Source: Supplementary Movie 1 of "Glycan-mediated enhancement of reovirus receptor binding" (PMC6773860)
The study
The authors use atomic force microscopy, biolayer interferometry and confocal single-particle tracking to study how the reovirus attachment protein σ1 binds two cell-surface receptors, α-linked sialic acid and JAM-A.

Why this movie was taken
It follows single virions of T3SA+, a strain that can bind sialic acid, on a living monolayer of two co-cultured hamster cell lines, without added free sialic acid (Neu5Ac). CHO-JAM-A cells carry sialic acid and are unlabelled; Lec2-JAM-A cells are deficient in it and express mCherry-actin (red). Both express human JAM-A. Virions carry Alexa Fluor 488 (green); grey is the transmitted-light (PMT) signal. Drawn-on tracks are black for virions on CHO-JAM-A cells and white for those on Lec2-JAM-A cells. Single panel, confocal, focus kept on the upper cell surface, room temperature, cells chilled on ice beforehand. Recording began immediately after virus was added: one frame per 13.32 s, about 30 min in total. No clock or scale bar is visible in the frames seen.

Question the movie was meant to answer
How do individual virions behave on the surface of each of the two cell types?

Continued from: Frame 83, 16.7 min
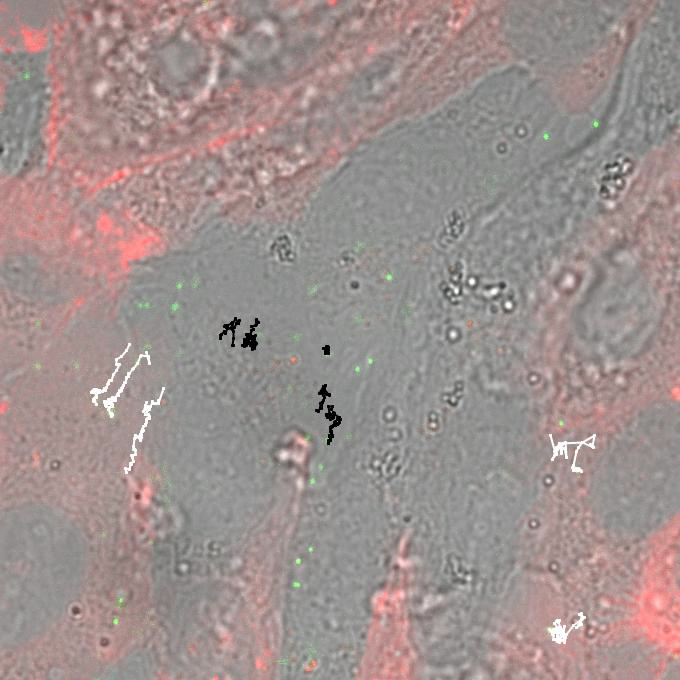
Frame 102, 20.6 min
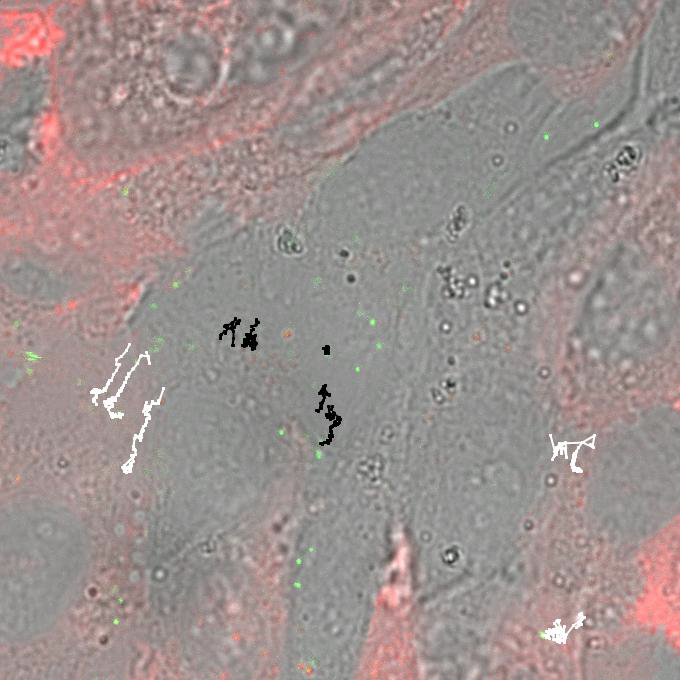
The Lec2-JAM-A lobe above the left mixed border is spreading, with its surface probably flowing inward. Its margin advances until about 19 min, first as a dense mCherry-actin band, then as thin arcs along the CHO-JAM-A border; by 20.6 min the bright actin has mostly dispersed, leaving a short rim. Meanwhile a virion behind it moves steadily away from the margin from 18.0 min, covering about half a nuclear width. That fits retrograde cortical flow pulling JAM-A-bound virus, so carriage had not paused everywhere, although this particle could instead lie inside the cell.

Older tracks also change course. The right-hand Lec2-JAM-A virion, nearly still since 11.4 min, moves back about a fifth of a nuclear width between 18 and 20 min, so its contacts could still exchange. One upper white-tracked virion on the left cell stops travelling inward and shifts toward the mixed border. The lower-right virion creeps outward.

The lower-junction protrusion, whose tip had folded into a ruffle, has thinned and pulled back, yet the trio beside it does not move. Two virions near the left nucleus are equally fixed; like the trio they stayed bright through the earlier focus shift, so they may lie under that cell rather than on it. On the CHO-JAM-A surface, the lowest tracked virion creeps while others hold.

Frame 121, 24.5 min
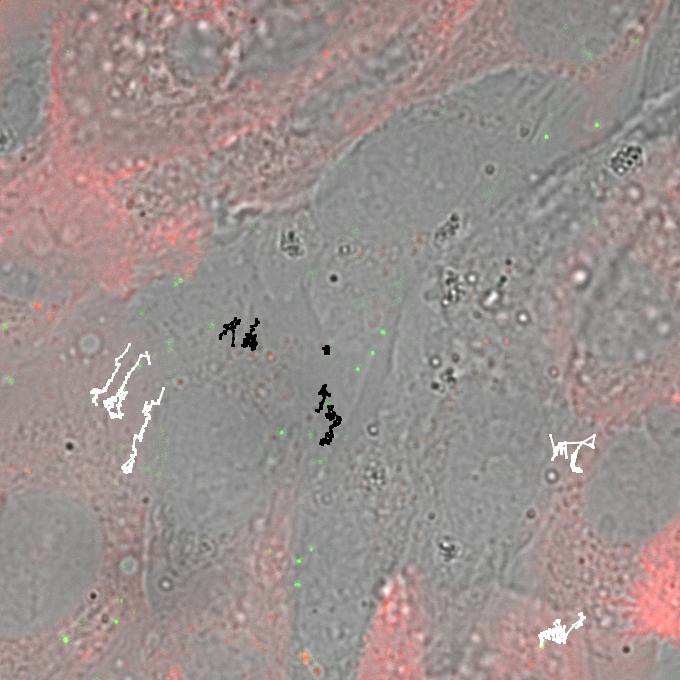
The Lec2-JAM-A lobe above the left mixed border spreads again after its earlier rim collapsed. Its refractile ruffle folds down by about 21.8 min. Two round, clear vesicles lie just behind that site at 22.4 min, and one can probably be followed deeper into the cell, as expected if the ruffle closed around medium to form macropinosomes. From 22.4 min an mCherry-actin-rich fan then advances over or alongside the CHO-JAM-A cell, probably by renewed branched-actin assembly.

Border virions barely move as the fan reaches them. The inward-travelling virion slows by 21.8 min and is missing by 23.3 min, through uptake, release or focus. On the left Lec2-JAM-A cell, one upper white-tracked virion now reverses, moving back along its old path by about a fifth of a nuclear width. Cortical flow toward the cell centre cannot explain this, so the flow has probably changed direction or the virion has moved to other JAM-A molecules.

A second Lec2-JAM-A protrusion, across the CHO-JAM-A cell from the trio, curls into a ring-like ruffle by 23.1 min and retracts to a blunt tip; the trio stays put. On the CHO-JAM-A surface, one of three central virions is fixed while the other two creep. The right-hand white-tracked virion is now too dim to follow, so its lack of movement cannot be read as binding.

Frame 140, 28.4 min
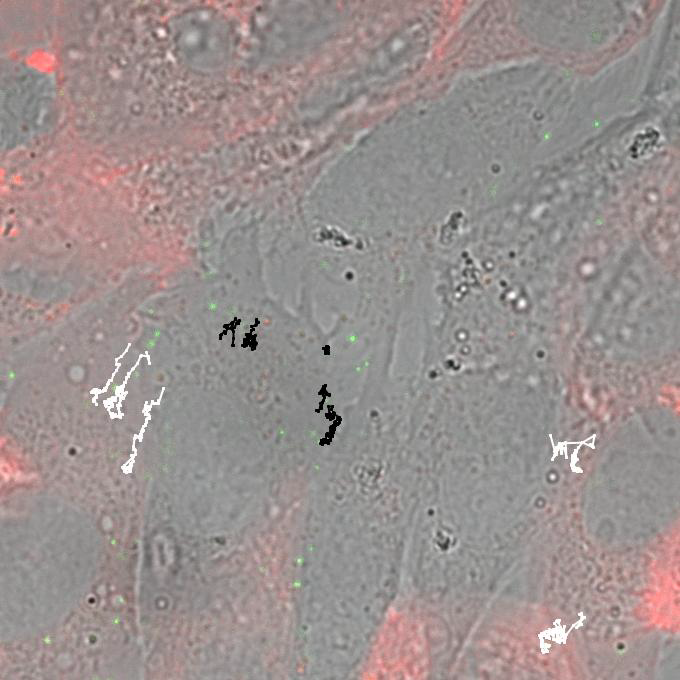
The Lec2-JAM-A fan above the left mixed border has reached its limit and is pulling back. Its mCherry-actin gathers at the tip at 25.1 min, pushes into a point over or beside the CHO-JAM-A cell by 25.7 min, then withdraws, with finger-like folds along its lower margin by 27.1 min. Actin assembly probably lost out to rearward flow because the new edge made few lasting adhesions.

Virions at that edge do not retreat with it and even creep slightly the opposite way until 27.8 min, so they are probably held on the CHO-JAM-A side. Another CHO-JAM-A virion creeps steadily toward this border, and the uppermost central one drifts about a quarter of a nuclear width by 27.1 min, then slows. Sialic acid therefore does not simply immobilise virions; exchanging bonds or moving membrane can still let them travel.

Lec2-JAM-A virions are not all travelling either. The lower-right white track still lengthens, but only slightly, and the upper left virion that had reversed now wanders within a small patch. The other three white tracks have stopped growing and no longer report mobility. The second Lec2-JAM-A protrusion retracts further, leaving a thin pale strand, while the lower-junction trio and upper-right pair stay fixed, which again fits particles held below the moving membranes.

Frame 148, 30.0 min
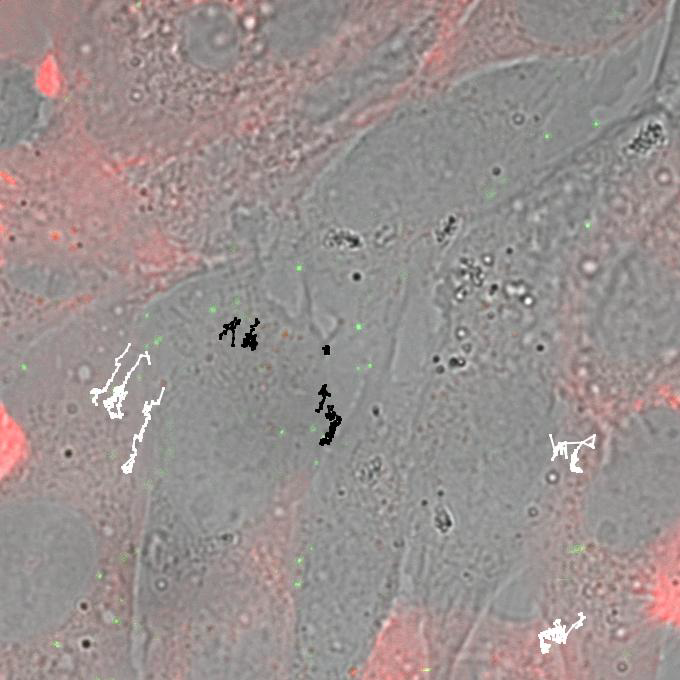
The Lec2-JAM-A fan keeps withdrawing above the left mixed border. Its finger-like folds give way from about 29.2 min to a smooth curved edge, probably margin pulled taut by cortical contraction, though it may partly be the uncovered CHO-JAM-A border. Virions beside it stay within a few spot-widths instead of retreating with it, which supports anchorage on the CHO-JAM-A side.

On the left Lec2-JAM-A cell, one bright virion near the far margin creeps steadily inward, about a seventh of a nuclear width in under 2 min, and a vesicle nearby shifts slightly the same way while a deeper granule does not. Inward flow of the local membrane or cortex could carry both, as it probably did on the opposite corner earlier. An mCherry-actin-rich mass enlarges at that end of the cell, so its cortex is active.

The uppermost central CHO-JAM-A virion drifts again, so its slowing was temporary. Another, visible from 29.2 min, drifts a little, probably newly landed or refocused. The lower-junction trio and upper-right pair stay fixed. At the lower right, the margins draw apart and leave a small triangular gap between the cells.

Dashes over right-hand Lec2-JAM-A cells, and a large smeared particle seen only at 28.6 min, show that mobile virus remains. Sparse binding there is therefore unlikely to reflect exhausted supply; poor capture without sialic acid fits better.

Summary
Reovirus uses σ1 to grip cells. Earlier work suggests that low-affinity sialic acid binding brings T3SA+ virions to the membrane, where they may diffuse until σ1 also binds JAM-A (PMC3150272). Here Alexa 488 virions reached the CHO-JAM-A surface and cell borders within the first minute, and many stayed. Lec2-JAM-A cells carried fewer, mostly on the left cell, although moving virions passed over others even near 30 min, so supply was not exhausted.

Between 4 and 10 min, virions on the left Lec2-JAM-A corner travelled inward along nearly parallel paths, probably with retracting membrane or flowing cortex; after about 20 min one reversed. The right-hand Lec2-JAM-A virion alternated pauses with jumps until 11.4 min, rested, then moved again at 18–20 min. Most tracked CHO-JAM-A virions wandered within small patches, but one ran straight after 2.4 min and others crept later. Lec2-JAM-A edges protruded, ruffled and withdrew repeatedly, from about 3 min onward. Some virions near the upper border vanished around 12–13 min while neighbours stayed sharp, suggesting release or uptake, but later fading accompanied a focus shift. No frame shows entry directly.

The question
The movie answers partly. At six sampled times, compact spots numbered 13–31 on CHO-JAM-A cells and their borders against 8–20 on Lec2-JAM-A cells covering about the same area. CHO-JAM-A tracks extend about a tenth to half of a nuclear width; Lec2-JAM-A tracks reach roughly 0.6 to 1, by hops or directed drift. The compact black and longer white tracks at 10.0 and 16.7 min show this best. This fits sialic acid aiding capture and adding σ1 contacts that restrain movement. Reovirus can also be confined while waiting for clathrin-coated pits (PMC2777510), which this movie cannot exclude.

The contrast is not absolute: both cell types have confined and moving virions. Only five tracks per type are visible, three black ones stop growing before 10 min, focus shifts, and moving Lec2-JAM-A membrane lengthens some tracks. Within this movie, without free Neu5Ac or JAM-A blockade, the receptors' roles cannot be separated.

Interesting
First, neighbouring Lec2-JAM-A virions moved inward almost in parallel (4–10 min). JAM-A may couple bound virus to cortical actin flow, as receptors of other viruses do (PMC2777510). I am moderately confident of carriage, less so of the linkage. Track virions beside membrane and actin markers, inhibit myosin II or actin assembly, and delete JAM-A's cytoplasmic tail.

Second, the lower-junction trio and an upper-right pair are probably not held at junctions on the upper surface. They scarcely moved after about 12 min, while nearby margins advanced and withdrew, and they kept their brightness at 15–17 min when many surface virions dimmed by about half. They probably lie lower, on exposed substrate or under cell margins; in the companion Neu5Ac movie, virions also stay fixed in what looks like a cell-free gap. I am fairly confident they lie at a different height, less so that they are on substrate. Take optical sections with a membrane marker, and add virus to cell-free dishes; then exclude such particles before comparing mobility.

Third, a Lec2-JAM-A ruffle folded down near 21.8 min and left two clear vesicles behind it at 22.4 min. They may be macropinosomes, perhaps a route for carrying virus inside. I am fairly unsure, and no virion was seen entering one. Add fluorescent dextran, image in three dimensions, and compare virus-free cells to test whether virus stimulates ruffling.

